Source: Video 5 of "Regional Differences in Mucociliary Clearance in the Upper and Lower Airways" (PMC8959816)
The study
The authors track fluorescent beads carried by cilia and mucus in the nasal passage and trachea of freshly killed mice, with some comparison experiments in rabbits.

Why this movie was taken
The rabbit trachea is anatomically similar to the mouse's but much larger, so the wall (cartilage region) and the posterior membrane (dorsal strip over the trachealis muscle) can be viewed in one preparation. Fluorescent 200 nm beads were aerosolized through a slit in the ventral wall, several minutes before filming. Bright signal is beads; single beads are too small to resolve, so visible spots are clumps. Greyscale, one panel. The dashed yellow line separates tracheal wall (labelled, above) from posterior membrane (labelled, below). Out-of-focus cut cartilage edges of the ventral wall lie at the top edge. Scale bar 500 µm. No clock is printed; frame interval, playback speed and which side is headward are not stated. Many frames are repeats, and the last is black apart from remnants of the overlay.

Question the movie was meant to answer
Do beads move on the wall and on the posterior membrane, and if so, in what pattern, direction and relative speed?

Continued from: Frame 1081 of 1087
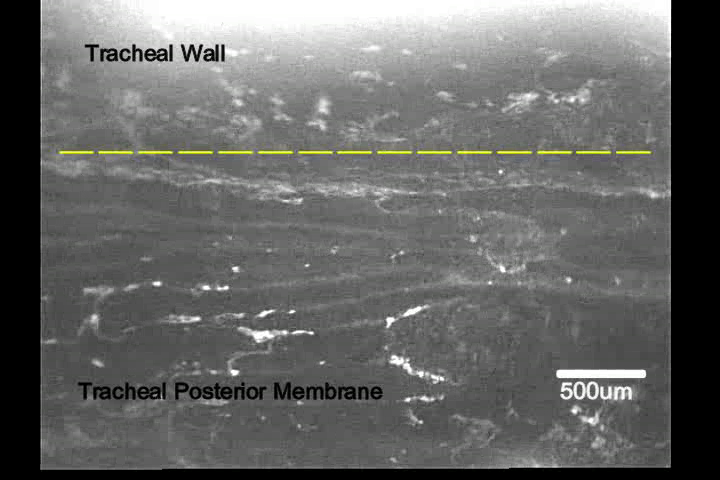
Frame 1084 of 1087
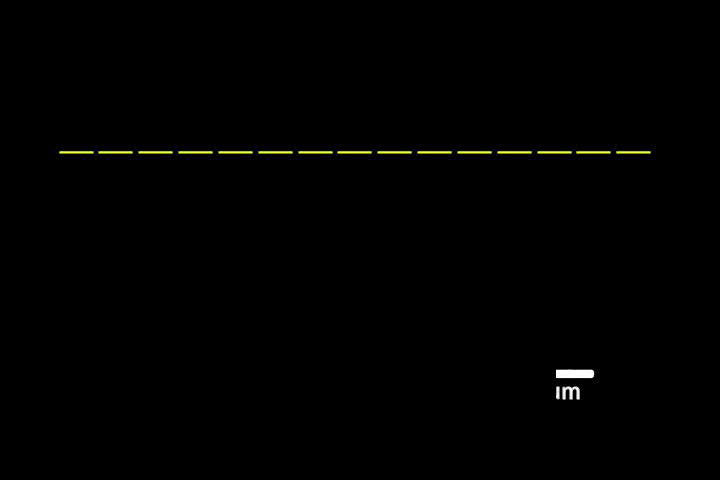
The recording ends here, so the loss of all bead signal says nothing about the epithelium. Cilia could not clear both regions within a frame or two, and only remnants of the overlay persist.

In the last usable view, just before the blackout, the tissue looks as it did in the previous note. Beads on the wall and in the border stream show no measurable shift, and the sheet's tip in the middle lane moves at most about 10 µm, near the measurement limit. The clumps packed at the slow patch hold their arrangement. So few frames cannot test for fatigue, and the lack of visible movement does not mean the cilia have stopped.

The earlier conclusion stands: beads on both epithelia move the same way along the axis, with slow wall flow drifting toward a generally faster but uneven membrane. Whether that direction is headward, and whether the slow patch reflects adherent mucus or weak cilia, remains unresolved.

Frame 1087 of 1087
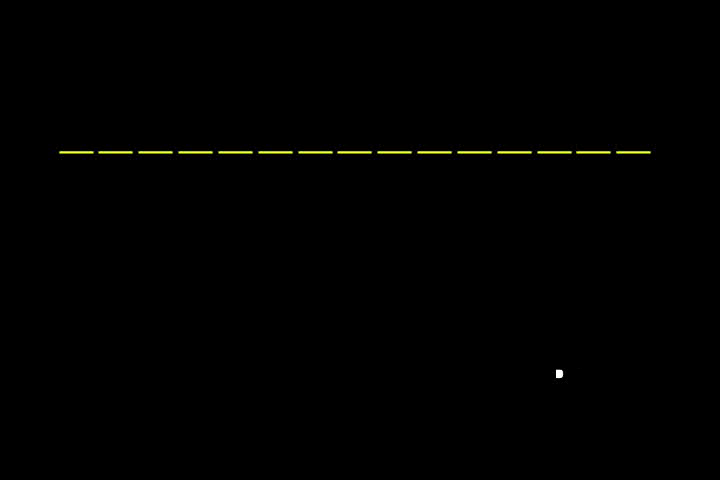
The epithelium is no longer in view, so this interval reveals nothing about its cilia or mucus. No bead signal remains over either the wall or the posterior membrane, and only the overlay is still changing. This is the end of the video, not clearance or ciliary arrest.

The last usable evidence therefore still sets the limits. Both epithelia were transporting beads without visible fatigue, and the slow patch and tethered loop still held mucus back. Telling adherent mucus from weak cilia at the patch would require imaging ciliary beat directly there, or washing the mucus away and adding fresh beads.

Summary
Mucus, and the beads in it, keeps moving without breathing, cough or blood flow, so cilia are the likely motor, although the beads report transport and the cilia themselves are not seen. Bead clumps on both epithelia moved the same way along the axis throughout the usable recording (frames 1–1081; no clock is given). Mucus on the posterior membrane ran in longitudinal streams, and a new stream formed beside the border by frame 139. Slow, oblique wall flow fed the membrane: one clump crept from the wall at frame 1, reached the border by about 583 and was inside the membrane by 715, its pace rising from under 1 to about 2.4 µm per frame.

A rounded patch compressed, stalled and diverted incoming rows from 316 onward, while the speckle inside it never moved along the axis. A tethered strand closed into a ring by 427, had gathered its tail by 580 and held back its lane. From about 715, a cohesive bead-speckled sheet advanced and deformed in the middle lane.

There was no general slowing. Beside the border, the downstream half slowed from about 3.3 to 2.4 µm per frame, but the upstream half and the wall became slightly faster. That is local redistribution, not fatigue. Frames 1084–1087 are only the video ending.

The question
The movie answers this partly. Beads clearly move on both regions, in the same axial direction. Over the wall they travel as scattered clumps, at roughly 0.8–1.5 µm per frame, and drift obliquely toward the membrane; static tissue texture on the membrane shifts only about 45 µm the same way over the whole movie, too little to explain a drift of up to about 280 µm. On the membrane they gather into longitudinal streams, which may follow folds (rugae): about 2–4 µm per frame beside the border and up to 5–7 in the middle lane. Speed falls again farther from the border, to about 1–2 µm per frame, and blocked or tethered lanes can be as slow as the wall.

Frames 1, 139, 316 and 580 show the contrast; 583–805 show a wall clump crossing and speeding up. In the study's opened mouse trachea, nearly all wall beads stay put while a narrow stream moves, so the rabbit wall is slow but not idle. Real-time speeds and headward direction cannot be established, and one preparation cannot show how general the pattern is.

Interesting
1. A rounded patch makes beads pile up and detour (316–1081). Its interior does not travel, so it is not a drifting raft; it could be adherent mucus or an area of absent, weak or misaligned cilia. I am confident of the local resistance, not its cause. High-speed imaging of ciliary beat there, then washing and adding fresh beads, would separate these.

2. A strand stays anchored while it curls into a ring and clumps queue behind it (316–805). In pigs, strands can stay attached to submucosal gland ducts (PMC9060506) or be held by mucin reaching out from goblet cells (PMC5596833). The rabbit trachea normally lacks submucosal glands (PMC7821608), so a surface secretory cell or damaged spot is the likelier anchor here. The tether is likely; its origin is a guess. Mucin staining at the anchor, or cutting the strand, would test it.

3. A bead-speckled sheet bends into a U and then a narrower V yet remains coherent (820–1081), its side away from the border moving fastest, suggesting elastic mucus sheared by unequal lanes. I am fairly confident of the cohesion, less so of its basis. Reducing mucin disulphide bonds should make it break up; mapping beat direction and frequency would test whether ciliary drive sets the lanes.

